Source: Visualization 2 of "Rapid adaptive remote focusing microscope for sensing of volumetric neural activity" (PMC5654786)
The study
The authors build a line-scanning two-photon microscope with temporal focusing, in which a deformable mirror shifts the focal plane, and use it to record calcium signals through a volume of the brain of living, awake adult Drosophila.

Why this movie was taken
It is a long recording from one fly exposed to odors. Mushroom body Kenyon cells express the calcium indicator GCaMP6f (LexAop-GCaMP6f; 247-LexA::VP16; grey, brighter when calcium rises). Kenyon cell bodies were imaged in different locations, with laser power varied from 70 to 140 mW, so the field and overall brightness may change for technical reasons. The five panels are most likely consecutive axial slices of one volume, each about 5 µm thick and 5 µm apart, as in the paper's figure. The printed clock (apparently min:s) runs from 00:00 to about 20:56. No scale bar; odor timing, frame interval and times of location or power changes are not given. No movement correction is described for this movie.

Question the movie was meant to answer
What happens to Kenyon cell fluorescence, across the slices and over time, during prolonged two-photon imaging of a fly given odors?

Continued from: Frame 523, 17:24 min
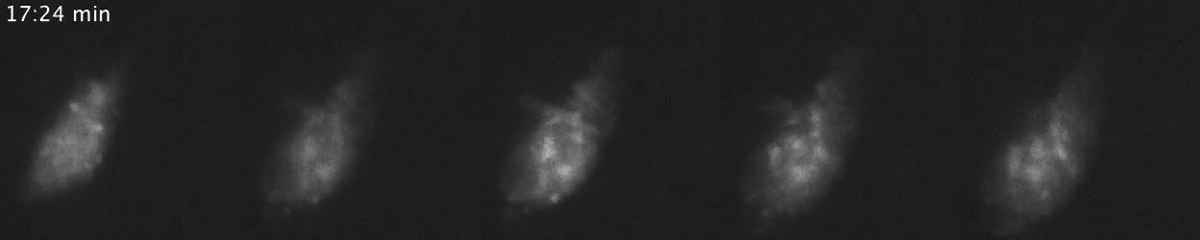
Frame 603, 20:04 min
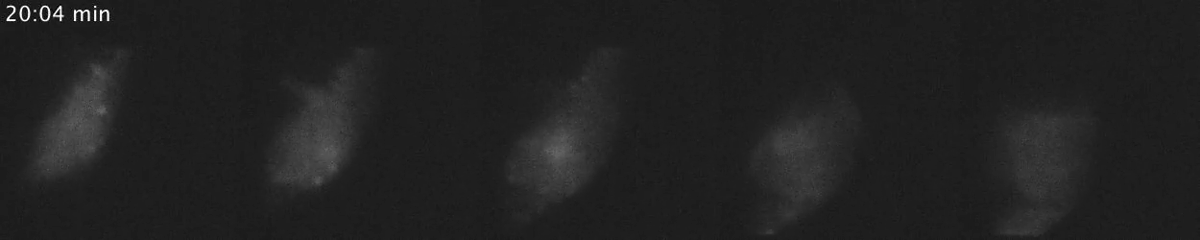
The Kenyon cells finish one odor train, answer a second, and then respond again after the volume is moved. The methylcyclohexanol response lasts to 17:28 and clears by 17:32. The companion recording of this stretch labels octanol at the 17:40 rise, then isoamyl acetate at 18:08, methylcyclohexanol at 18:20 to 18:24 and octanol at 18:36 to 18:40. In that faster recording GCaMP6f rises within about a second of the odor label, stays up for its 5 to 8 s, and falls back within about 4 s of its end, so these are odor-locked responses. Each odor redraws its own pattern a minute later. Octanol resembles isoamyl acetate more than methylcyclohexanol does, so the first two recruit more of the same cells or neurites. The first slice's small spots persist between responses, probably as strong expressers.

At 18:48 the third slice stays the same while the outer ones change, so the slices have been spread apart in depth; the volume then moves until 19:04. The flat-edged profile of the fifth slice returns much as at 10:16, so it is recurring deep anatomy.

Three further rises at 19:20, 19:36 to 19:40 and 19:52 repeat the same order of patterns, and by 20:04 GCaMP6f is back to its 19:12 level. The central spot survives at rest, supporting anatomy. The cells still respond and recover after 20 minutes.

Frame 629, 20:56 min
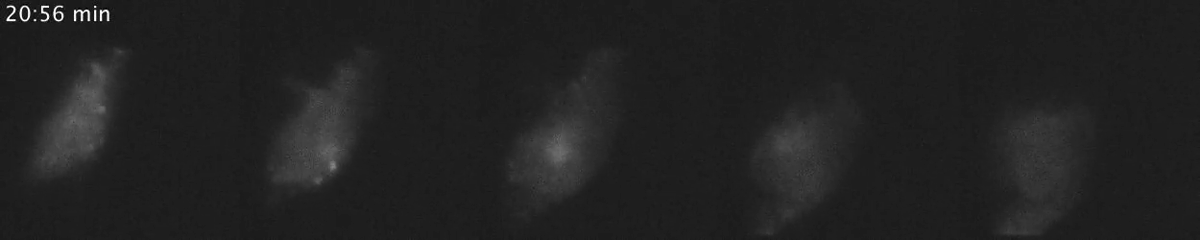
The Kenyon cells close the recording with a full train of three calcium rises about 16 s apart, each returning to rest, while the same tissue stays in view. GCaMP6f is low until 20:12. At 20:16 it brightens broadly in all five slices and clears by 20:24. At 20:32 to 20:36 patches brighten in the second and third slices, along with a strand beside one margin of the third and spots or strands in the two deepest. By 20:40 most of this is gone. At 20:48 the strand and part of the central patches return, but one flank of the third slice stays dimmer, the fifth barely responds, and the first rises more.

The third rise resembles the first more than the second, and each closely repeats its counterpart a minute earlier. If the labelled order from the stretch before 18:44 still holds, the inputs are isoamyl acetate, methylcyclohexanol and octanol, recruiting partly shared neurites or cells.

By 20:56 the resting pattern, including the anatomical central spot, is back, with no sign of lost excitability after nearly 21 minutes. Small spots at the second slice's margin are brighter than before, perhaps a few still-active somata or a slight focus change.

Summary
Mushroom body Kenyon cells receive odor information from projection neurons onto claw-like dendrites in the calyx. Depolarization admits calcium, which brightens GCaMP6f until the calcium is cleared. Here the cells rest at a low, fairly even level and respond in regular trains: three rises 12 to 20 s apart, with trains starting about once a minute. Seventeen trains are visible, starting near 00:48, 01:48, 03:32, 04:48, 05:52, 07:36, 09:20, 10:28, 11:28, 12:28, 13:40, 14:48, 16:00, 17:08, 18:08, 19:20 and 20:16. The longest gaps come around relocations. Rises fade within about 8 s while the outline stays put, so they are reversible calcium.

A companion recording of the same tissue from 16:44 to 18:44 prints the odors, in the order isoamyl acetate, methylcyclohexanol, octanol, each coinciding with a rise.

The sampled cells changed repeatedly. The signal vanished at 04:16–04:24 and 06:36–06:40, probably through a blocked laser. Jumps at 02:40–03:12, 06:44–07:16 and 08:20–09:00 fit searches for a location. At 10:04, 13:12 and 18:48 the depth spacing of the slices also changed, so a landmark's move between slices does not always measure a shift in micrometers.

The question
Kenyon cell fluorescence rises in odor-locked, patchy patterns, often in all slices but unequally, and returns to baseline after each odor. Odor timing is shown directly only for 16:44–18:44; the matching rhythm and repeating patterns make it likely throughout. In fixed fields, the first rise of each train stays within about 20% from 10:28 to 12:28, from 13:40 to 16:00 and from 19:20 to 20:16, and the cells still respond at 20:48, so excitability shows no obvious loss. Resting signal slips by roughly 6–13% from 10:08 to 13:08 and by 2–5% from 13:24 to 16:40, so bleaching or drift is modest there. It fell more, up to nearly half in one slice, from 01:12 to 02:36. Changes in location, slice spacing and laser power prevent measuring bleaching over the whole 21 minutes.

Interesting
1. The first and third rises of a train look alike (mean pattern correlation about 0.8), while the middle one differs (about 0.5); each repeats itself across trains (0.8–0.9). Octanol and isoamyl acetate thus seem to recruit more shared cells than either shares with methylcyclohexanol. Confidence is high in the pattern, moderate in odor identity outside the labelled stretch. The third rise is usually weaker, through adaptation or odor strength. Test: randomize odor order.

2. Responses are broad: isoamyl acetate raises about half of the labelled tissue by more than 50%, although Kenyon cell spiking is known to be sparse. Much of this may be calycal dendrites, or blur between packed somata. Confidence is moderate to low. Test: add a nuclear marker and a postsynaptic calcium indicator, and weaken APL inhibition to see whether patches spread.

3. A central spot stays bright at rest in many views to 20:56. It is probably anatomy, such as dense neurites converging on the axon bundle, though sustained calcium is possible. Confidence is moderate. Test: co-express a calcium-insensitive red marker; a constant green-to-red ratio would indicate anatomy.

